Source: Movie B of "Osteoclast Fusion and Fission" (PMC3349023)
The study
The authors use live cell imaging over several days to follow osteoclasts, the multinucleated cells that resorb bone. They use osteoclasts generated in vitro from mouse bone marrow with M-CSF and RANKL, and native osteoclasts isolated from rabbit bone, and ask what happens to such a cell after it has formed.

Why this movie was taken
It shows the native cells. Osteoclasts from calvariae and tibiae of 5-day-old New Zealand white rabbits, with co-isolated osteoblast-like cells, were seeded in plastic culture flasks, kept 48 h at 37 °C and 5% CO2, then filmed. Single panel, wide-field phase contrast, ×40 objective, no fluorescent marker, no added treatment stated. The printed clock runs from 0.02 to 72.85 h over 875 numbered images, about 5 min apart. A scale bar is drawn at lower right; its length is not given. Unsure: the legend of a figure linked to this movie says mouse, but the movie caption and main text say rabbit.

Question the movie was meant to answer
How do a mature osteoclast and the cells around it behave over several days in culture, in shape, movement and contacts?

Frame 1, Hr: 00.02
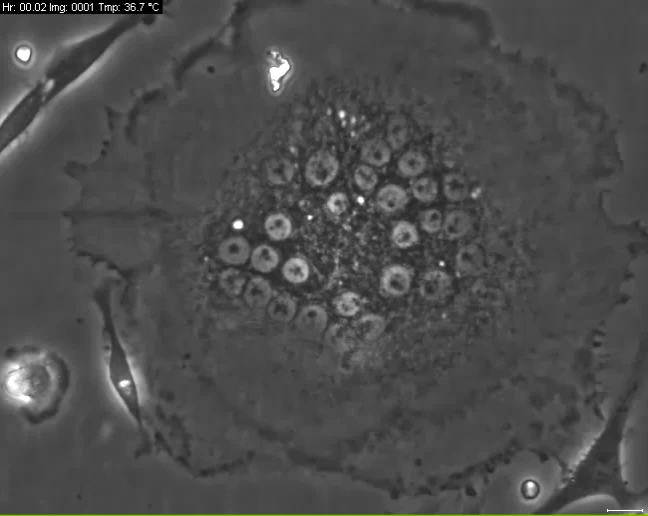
The cell filling the view is a mature native osteoclast, built by fusion of monocyte-lineage precursors that pooled their nuclei in one cytoplasm. About thirty nuclei are visible, many with dark nucleoli, gathered around a granular centre probably crowded with mitochondria, lysosomes and other vesicles. Around them the cytoplasm thins into a very broad, organelle-poor skirt. On bone, an osteoclast seals an actin-rich ring to the matrix and pumps acid and proteases such as cathepsin K through a ruffled border. On plastic there is nothing to resorb, and osteoclasts typically spread flat, holding on with a peripheral belt of podosomes, which phase contrast cannot identify here.

The slender, spindle-shaped neighbours are probably the co-isolated osteoblast-like cells. In bone, such stromal cells supply M-CSF and RANKL, which sustain osteoclasts; whether they do so here is not shown. One lies against the osteoclast's margin and another comes close to it on the opposite side. A small rounded cell nearby could be a mononuclear precursor.

The osteoclast now looks intact, well spread and not obviously polarised for migration. Its margin is scalloped, with dark, thickened folds that suggest ruffling, and short tethers that suggest local retraction. Three days of filming will test whether this form is stable, or whether the cell moves, fuses, divides its cytoplasm or dies.

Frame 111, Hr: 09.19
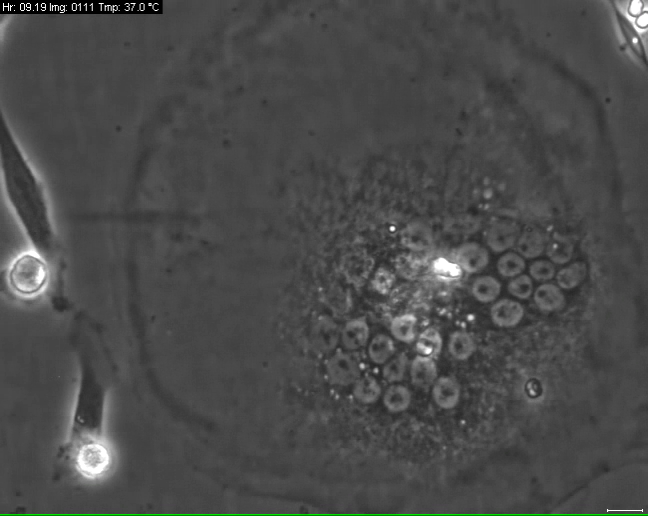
The osteoclast is reorganising without clearly moving away. By 0.7 h its scalloped, tethered margin has become mostly a smooth arc edged by a broad dark band, so the early retraction was transient. The band's position would suit a podosome belt, but phase contrast shows only thickness and density. The edge then pulls in and re-spreads repeatedly at different places: beside the flanking spindle cell at 1.2 h, close to the nuclei at 2.0–2.7 h, and as a sharp concave edge under the nuclei at 4.7 h, which a thin lamella has covered again by 5.2 h. Smaller retreats follow to about 7.4 h. Such local cycles suggest loss of adhesion followed by actin-driven protrusion.

The nuclei and granular cytoplasm have shifted off-centre, and by 9.2 h the ring of nuclei has loosened into two groups within one cytoplasm. Microtubules and dynein probably help, though cytoplasmic flow could also carry them. No fusion or division is visible.

Two refractile bodies, probably debris or dying cells, travel from the margin to lie among the nuclei by about 9 h, engulfed or on top. The flanking spindle cell pulled its long process back while another approached, so these contacts are temporary.

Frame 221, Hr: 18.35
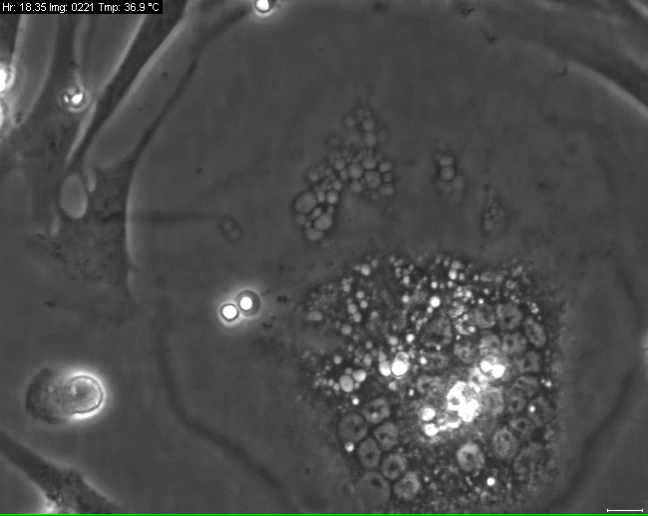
Between about 17 and 18.4 h the osteoclast becomes heavily vacuolated. Small vesicles multiply in the granular centre first; clusters of larger, clear vacuoles then appear in the formerly organelle-poor skirt within about 20 min, between 18.0 and 18.35 h. The speed suggests swelling and fusion of endosomes or lysosomes, perhaps fed by macropinocytosis; an osmotic or metabolic stress is also possible, and phase contrast cannot separate them. The nuclei still have distinct outlines and the cell remains spread, so this is not yet evidence of death.

A slower build-up came first: more refractile bodies joined those already between the nuclei, forming a conspicuous cluster by 12.4 h. Small bright spheres reached the nuclear region by 13.7 h, so the osteoclast may be engulfing dying cells or debris, although spheres could simply lie on top.

The margin beside the nuclei pulled in again near 12.4 h and had re-spread by 13.7 h. Meanwhile, probable osteoblast-like cells gathered and flattened along the opposite margin, making contact more extensive without visible fusion.

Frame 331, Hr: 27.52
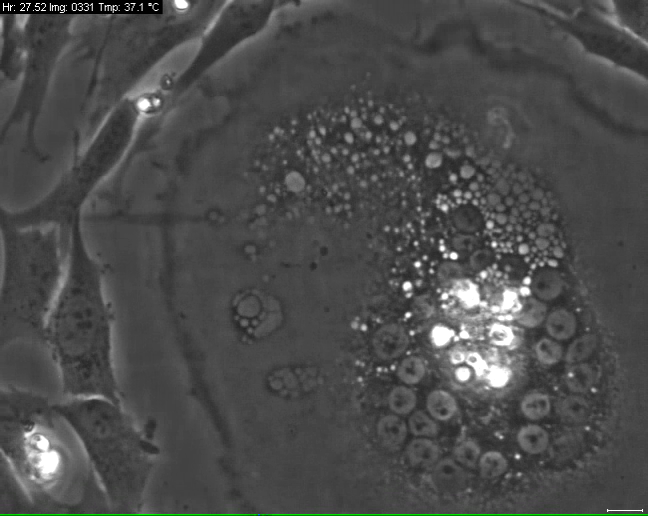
The osteoclast's vacuolation proves episodic and reversible. It grew to a peak near 19 h, with nuclei spreading among the vesicles, and had mostly cleared by about 20 h. Only small, changing clusters followed until 26 h; then vesicles filled the near skirt within 20 min, formed a dense crescent that peaked near 27.3 h, and were starting to thin at 27.5 h. Such turnover suggests bursts of fluid uptake or endosome-lysosome swelling, cleared by fusion, shrinkage or exocytosis. Clearing within about an hour, with nuclei still sharply outlined, argues against a steady slide into death, though transient stress remains possible.

The paired bright spheres, probably debris or remains of a dying cell, reached the granular region's edge by 19.85 h and appear to join the refractile cluster by 21.35 h. Another bright body at the opposite edge at 24.35 h is probably the one that had joined by 26 h. This strengthens the case for engulfment and retrograde transport, though movement over the upper surface is not excluded.

A probable osteoblast-like cell on the flank rounds up at 25.7–25.9 h, splits in two by 26.0 h and re-spreads, so this neighbour divides by mitosis. The osteoclast's nuclei shift without any visible division.

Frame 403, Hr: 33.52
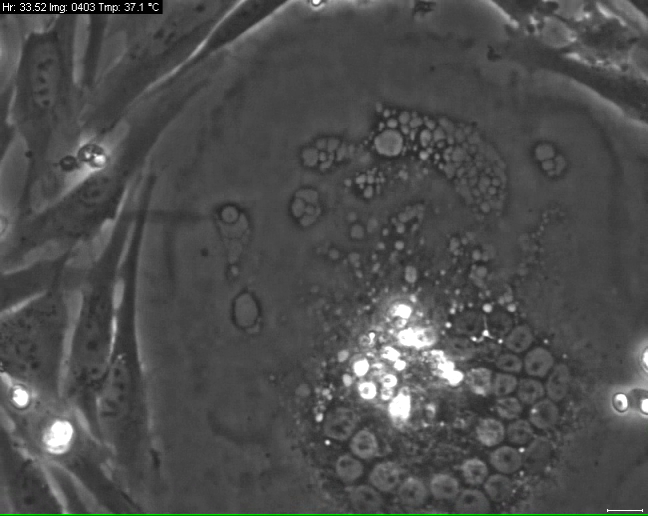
The osteoclast runs through at least one more full cycle of vacuolation, which now looks like a recurrent behaviour. The dense crescent had mostly cleared by 28.5 h. From 30.2 h separate vacuole clusters in the skirt enlarged while vesicles filled the granular centre; by 31.5 h a packed sheet of larger vacuoles occupied the skirt while the centre emptied, and only scattered clusters remained at 32.5 h. A new crescent is present at 33.5 h. Swelling and fusion therefore probably occur in the skirt and near the centre together, followed by shrinkage or discharge. Pulsed macropinocytosis is one possible driver; this peak, near 31 h, comes about 3.7 h after the last.

The nuclei stay sharply outlined and pack into an arc away from the vacuoles, around refractile bodies that rearrange but do not obviously diminish. A rounded cell resting over the skirt reached the vacuoles by 30.5 h; a second appeared at 30.7 h, and both slid across the skirt and off the far margin by about 31.2 h, so neither was engulfed and their hold was loose.

Probable osteoblast-like cells briefly left a gap, then elongated into parallel rows along the margin, without visible fusion.

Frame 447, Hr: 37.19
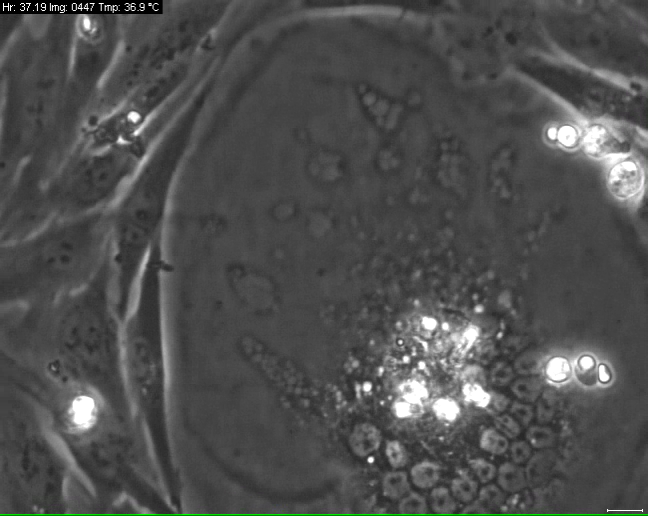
The osteoclast completes another vacuolation cycle, just under four hours after the last peak. By 34.7 h the crescent has grown into a coarse mass continuous with the granular centre. Vacuole outlines remain at 35.4 h despite defocus, but most have gone by 36 h, leaving small, changing clusters. Vacuoles enlarged in the skirt and filled in toward the centre, which again fits swelling and fusion in both places. Rapid loss suggests shrinkage or discharge, and the intact nuclei still argue against death.

The upper and flank margins draw inward, with spindle cells lying along the flank, suggesting modest retraction, although slight field drift may exaggerate the flank shift. Near another spindle cell, rounded refractile bodies cluster at the margin from 35.4 h, possibly a detached or dying neighbour.

A separate trio of spheres crosses the skirt to the nuclei by 36.7 h but remains intact and slips slightly back, so surface transport without engulfment is plausible.

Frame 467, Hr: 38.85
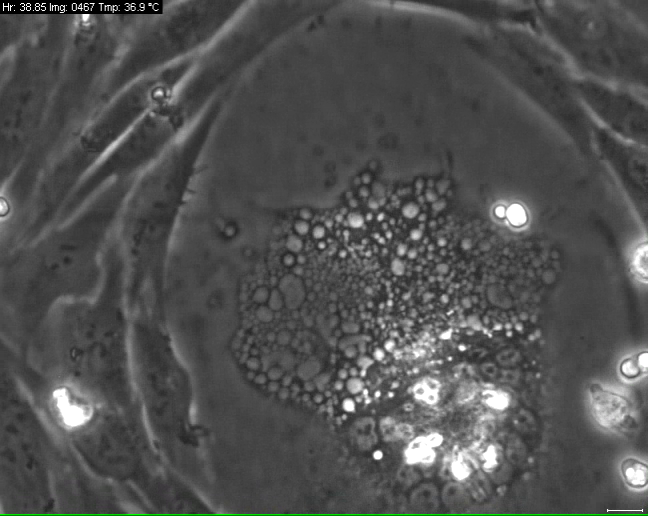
The osteoclast enters another vacuolation burst, about four hours after the last peak and so close to the spacing of the previous two. Until 37.7 h it held only small, shifting clusters in the skirt. By 38.0 h they formed a loose arc around the granular centre, and within about 20 min the cytoplasm between arc and nuclei filled with vacuoles. Such speed suggests existing endosomes or lysosomes swelling together, then fusing, as larger vacuoles stand among small ones by 38.85 h; rapid macropinocytosis could also supply fluid. The visible nuclei lie crowded beyond the mass, some less distinct, perhaps from focus or overlying vesicles.

The trio of spheres left the nuclei by 37.35 h, arguing against engulfment. I called the rounded cells at the margin possibly dying, but at least one appears to cross the skirt and extend pointed projections by 38.7 h, so it is probably a live, motile mononuclear cell, without visible fusion. The flank margin becomes uneven with short tethers, suggesting local retraction.

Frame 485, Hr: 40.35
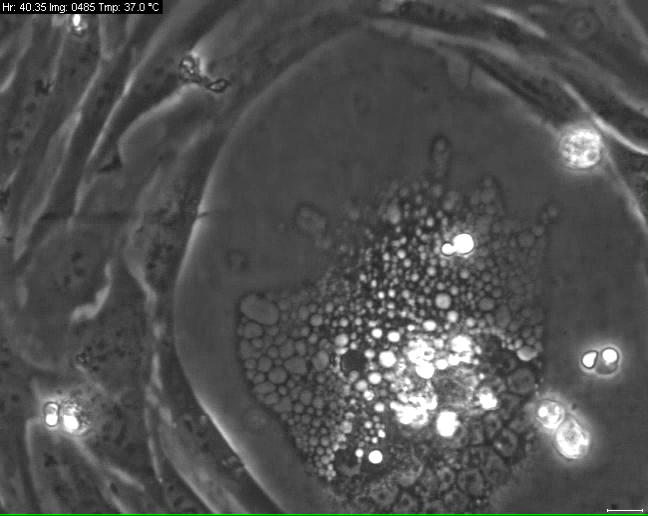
The osteoclast now holds its vacuolation instead of clearing it, about two hours into the burst. Fine vesicles give way to a tightly packed foam of medium vacuoles, so swelling and fusion probably outpace loss. Loss also occurs: one large vacuole, distinct from 39.35 to 39.85 h, is gone by 40.0 h, and by 40.35 h the foam has cleared from part of its outer edge, leaving a few isolated clusters. The nuclei, crowded beyond a sharp boundary, again show clear outlines, so their earlier indistinctness was probably optical.

The flank margin loses its tethers and becomes a smooth, bright-edged arc, while the skirt narrows somewhat toward the nuclear end, consistent with modest retraction and a thicker rim.

The pointed mononuclear cell withdraws its projections by 39.35 h. A rounded pair then approaches the nuclear region, probably this cell with a neighbour, though division is not excluded. Neither partner visibly fuses. The bright spheres now overlying the foam remain intact, suggesting surface transport.

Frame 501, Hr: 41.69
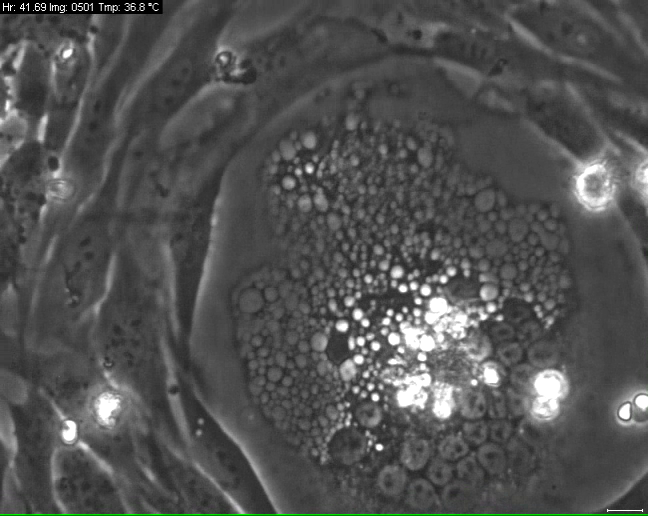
The osteoclast's vacuolation is spreading instead of clearing, making this burst, now over 3.5 h long, the most persistent so far. The partial clearing I noted was brief: vacuoles push into the skirt by 40.7 h, broaden into a continuous sheet by 41.0 h, and come close to the upper margin by 41.35 h. New fine vesicles mix with larger ones, so the cell is probably recruiting or forming endosomes as well as swelling and fusing existing ones. Membrane uptake could feed this, as could failing fluid export under stress. The nuclei stay sharply outlined with dark nucleoli, so collapse is not evident.

The upper margin draws inward and the far lower edge comes into view, consistent with continued retraction, though the whole field also drifts.

The bright spheres on the foam join the refractile store by 41.0 h, reviving possible engulfment without proving it. The rounded cell pair moves over the nuclei, compact and refractile, without visible fusion; a second rounded cell arrives at the upper margin.

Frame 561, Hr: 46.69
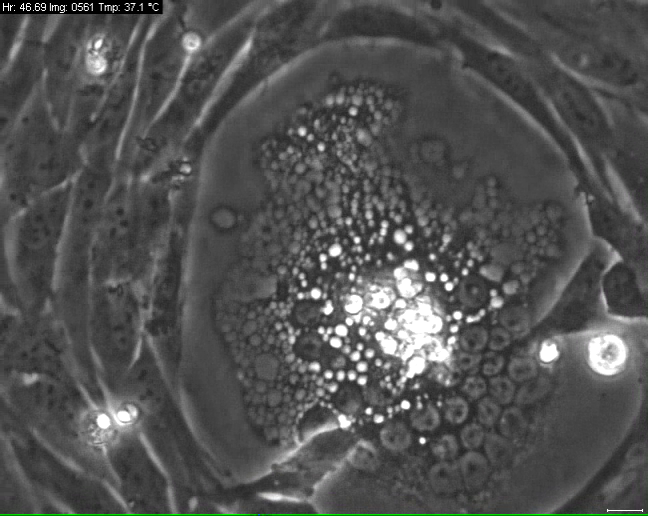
The osteoclast spreads past its neighbours instead of being walled in by them. At 42.0–42.35 h its smooth skirt appears on both sides of a spindle cell lying along the flank, and that cell rounds up inside the enlarged outline before sitting at the margin again by 42.85 h. The skirt has probably spread under or around it and loosened its hold. Osteoblasts are known to retract on contact with osteoclasts through semaphorin 4D and plexin-B1 (PMC5482063), but nothing here reports that signal.

A larger encounter begins near 45.2 h. A tapered spindle process lies across the nuclear end of the osteoclast and sweeps over it within an hour, while a smooth lamella with granular cytoplasm spreads on its far side. By 46.35 h the process no longer spans the cell: it ends among the nuclei, and by 46.69 h two clefts face each other across continuous cytoplasm. This resembles two osteoclasts fusing, but about twenty clear nuclei are visible before and after, and a large pair at the edge seems to reappear beyond the process. More probably one osteoclast extends beneath it; fusion with a nucleus-poor partner is not excluded.

Vacuolation thins near 43 and 45.7 h without clearing. The rounded pair over the nuclei is no longer distinct by 42.5 h, perhaps joining the refractile store.

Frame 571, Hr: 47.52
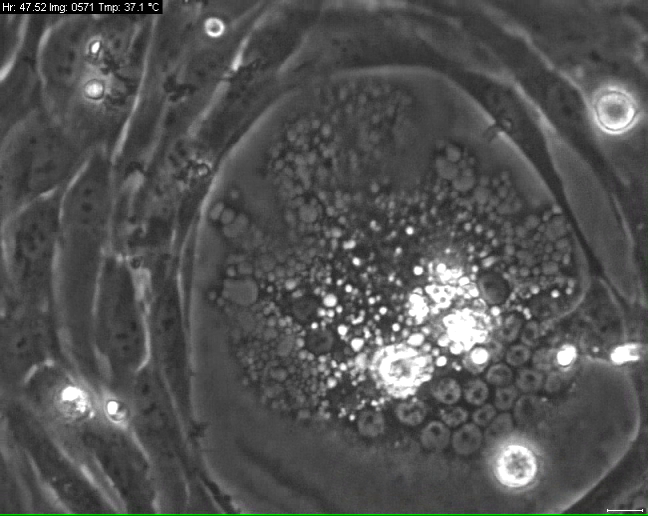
The osteoclast closes over the ground the spindle process had occupied. The lower cleft narrows to a slit by 47.02–47.19 h and is gone by 47.35 h, replaced by one continuous skirt; the opposite cleft shortens to a shallow notch. The cytoplasm on the two sides is therefore joined along a widening front, probably helped by membrane tension and actin remodelling along the closing edges. Faint dark streaks along the former cleft may be a fold or material caught beneath the skirt.

As the lower cleft closes, a granular, rounded body appears at its inner end and becomes more refractile by 47.52 h. It is probably the spindle cell or part of it, detached and rounding up, though whether it sits on the osteoclast or is engulfed is unclear.

The clear-outlined nuclei keep nearly the same packing as the clefts close and do not become more numerous, which again favours one cell resealing over fusion with a second osteoclast. Vacuoles stay mainly away from them, thinning near the upper margin. A large rounded cell crosses the skirt beside the nuclei without visible fusion, so contact alone is not enough.

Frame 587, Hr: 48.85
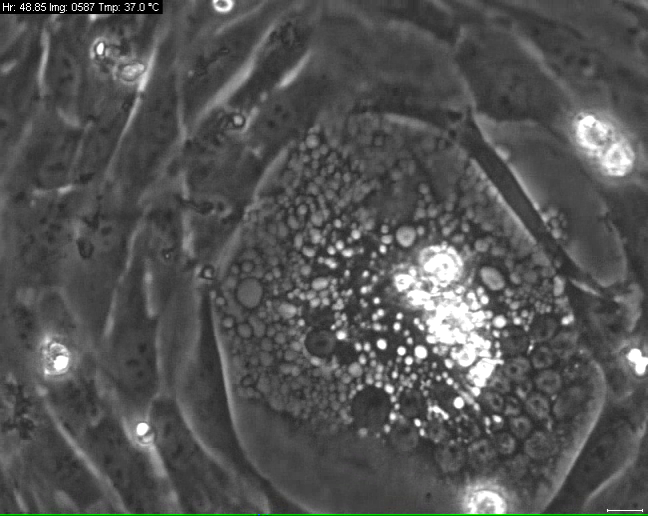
The osteoclast seals its last obvious notch and then draws in. The notch grows shallower from about 48.0 h and by 48.85 h is nearly one smooth margin, with nuclei filling the ground just inside it. The upper and flank margins then pull inward, probably by actomyosin tension and local loss of adhesion, though field drift contributes. Vacuoles now reach those margins and include larger ones. A few dark, rounded probable nuclei sit among vesicles, as they did before the spindle process crossed, and the rest stay packed and clear.

On the flank a smooth lobe has appeared beyond a spindle cell, and at 47.85–48.2 h small vacuoles show in line with that cell, so the osteoclast's skirt probably extends under it.

The granular body from the closing cleft joins the refractile store by 47.7 h. A second refractile body crosses the nuclei from the notch and probably reaches the store by 48.85 h; engulfment and surface transport both remain possible.

Outside, a rounded cell becomes two between 48.0 and 48.2 h, almost certainly by mitosis. So a mononuclear neighbour is proliferating, whereas no osteoclast nucleus visibly divides.

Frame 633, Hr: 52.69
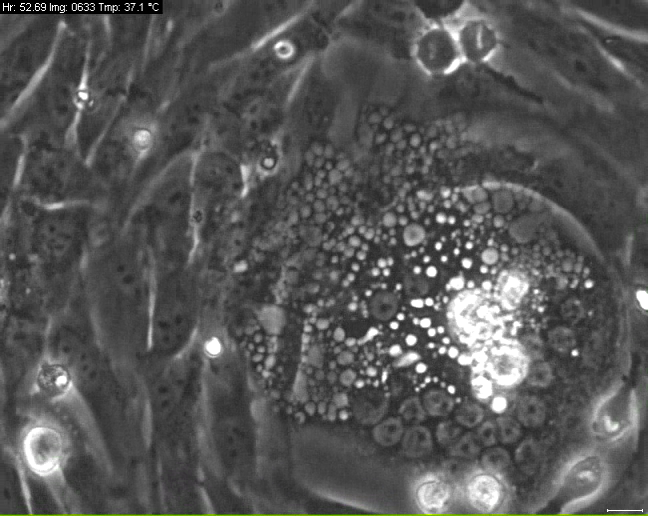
The osteoclast keeps remodelling its vacuoles and spreads further among its neighbours. A dense patch of fine vesicles fills the upper cytoplasm at 49.5 h and gives way to medium-sized foam by 50.7 h, supporting repeated vesicle formation followed by swelling and fusion. By 52.7 h the compact outline has broken up: vacuoles extend loosely beneath or between flank neighbours, and an arc crosses the cell where a dark spindle cell lay at 52.35 h, with vacuoles on both sides. The arc is therefore probably that neighbour's edge, not the osteoclast's own margin.

The smooth lobe beyond the flank cleft, with no visible nuclei, contains a small vesicle cluster at 49.0–49.4 h, and vacuoles lie between it and the main foam by 51.7 h. It is most probably the osteoclast's own skirt, parted only in appearance by the spindle cell, and loses its outline by 52.7 h; brief pinching-off or a separate neighbour is less likely.

Clear-outlined nuclei now line the lower edge, and a few sit among vesicles. Two rounded cells, probably the new daughters, move onto the lobe by 50.4 h; one crosses onto the osteoclast by 51.0 h and probably reaches the refractile store, without visible fusion.

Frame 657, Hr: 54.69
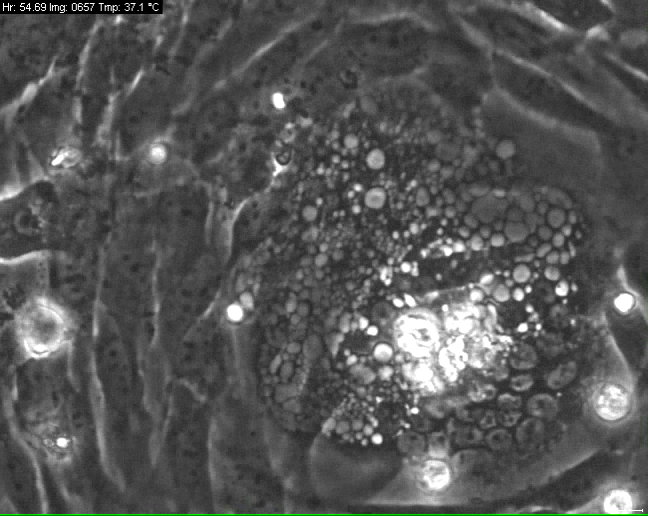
The osteoclast stays heavily vacuolated, but different regions now remodel their vacuoles differently. From 53.0 to 53.7 h the whole field fills with tightly packed foam. The arc breaks up as vacuoles occupy ground on both sides of it, and at 53.7 h a dark, spindle-shaped body lies there, so the arc was probably the edge of a neighbour lying over the osteoclast. By 54.7 h vacuoles beside the former arc have coarsened, probably by fusion, while the rest of the upper cytoplasm holds fine vesicles among a few large vacuoles, suggesting loss or fragmentation with renewed vesicle formation.

The refractile store loosens into two groups by 53.7 h and regathers by 54.35 h. A focus shift at 54.0 h resolves several large, rounded granular bodies in it, consistent with whole cells or their remains, either engulfed or lying on top.

Nuclei remain clustered, but several look smaller or more oval at 54.7 h; crowding or focus could explain this, and early condensation is not excluded. Two rounded cells on the lower skirt move apart without visible fusion.

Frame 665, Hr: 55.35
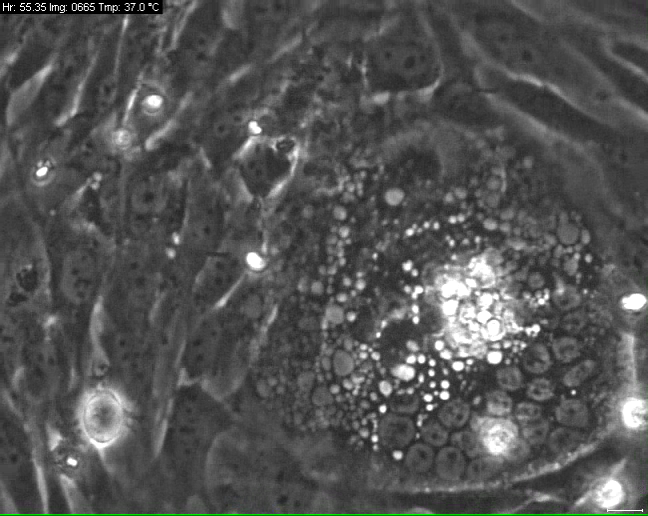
The osteoclast is now losing vacuole volume faster than it replaces it. Its coarse vacuoles beside the former arc persist at 55.02 h, but most are gone by 55.35 h, leaving clearer cytoplasm around the refractile store. Small, bright vesicles remain in curved rows and clusters. Large vacuoles have probably discharged, shrunk or fragmented; the rows could reflect microtubule-guided transport, which phase contrast cannot show. Such rapid clearing shows that over 16 h of heavy vacuolation has not abolished fluid handling.

The nuclei spread into the formerly smooth lower lobe and look rounder, with clear outlines and nucleoli. This weakens my suggestion of early condensation and favours crowding or focus. The lower skirt narrows behind a beaded, bright rim, consistent with modest retraction and edge thickening.

The refractile store stretches, then regathers, so its contents remain mobile. A rounded cell moves from the lower skirt onto the nuclei but keeps its own halo and outline, without visible fusion.

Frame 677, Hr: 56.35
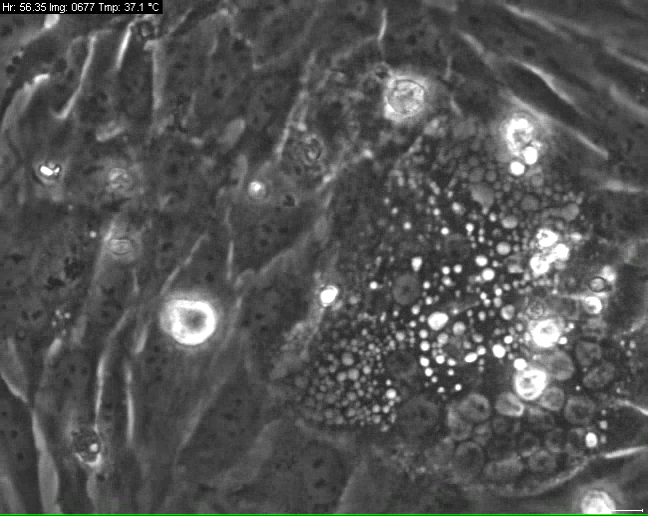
The osteoclast's refractile store comes apart, and much of it now looks like separate cells or cell remains that had gathered on the osteoclast. The store stretches and splits into two groups by 55.5 h. The upper group travels to the upper margin, where by 56.2 h it has resolved into distinct, haloed rounded bodies, one of them at or beyond the vacuolated edge. The lower group stays beside the nuclei, near the rounded cell that had been over them. This weakens my engulfment reading and favours loose surface attachment, although release of engulfed material is possible.

The osteoclast's vacuole loss was only local. Fine vesicles pack into a dense foam at its lower flank from about 55.7 h, while medium vacuoles crowd the upper edge and bright vesicles scatter through the cleared centre. Vacuole formation and swelling therefore probably continue at the periphery.

The flank margin facing the spindle cells draws in, suggesting further retraction. The nuclei keep clear outlines, with no visible fusion or fission.

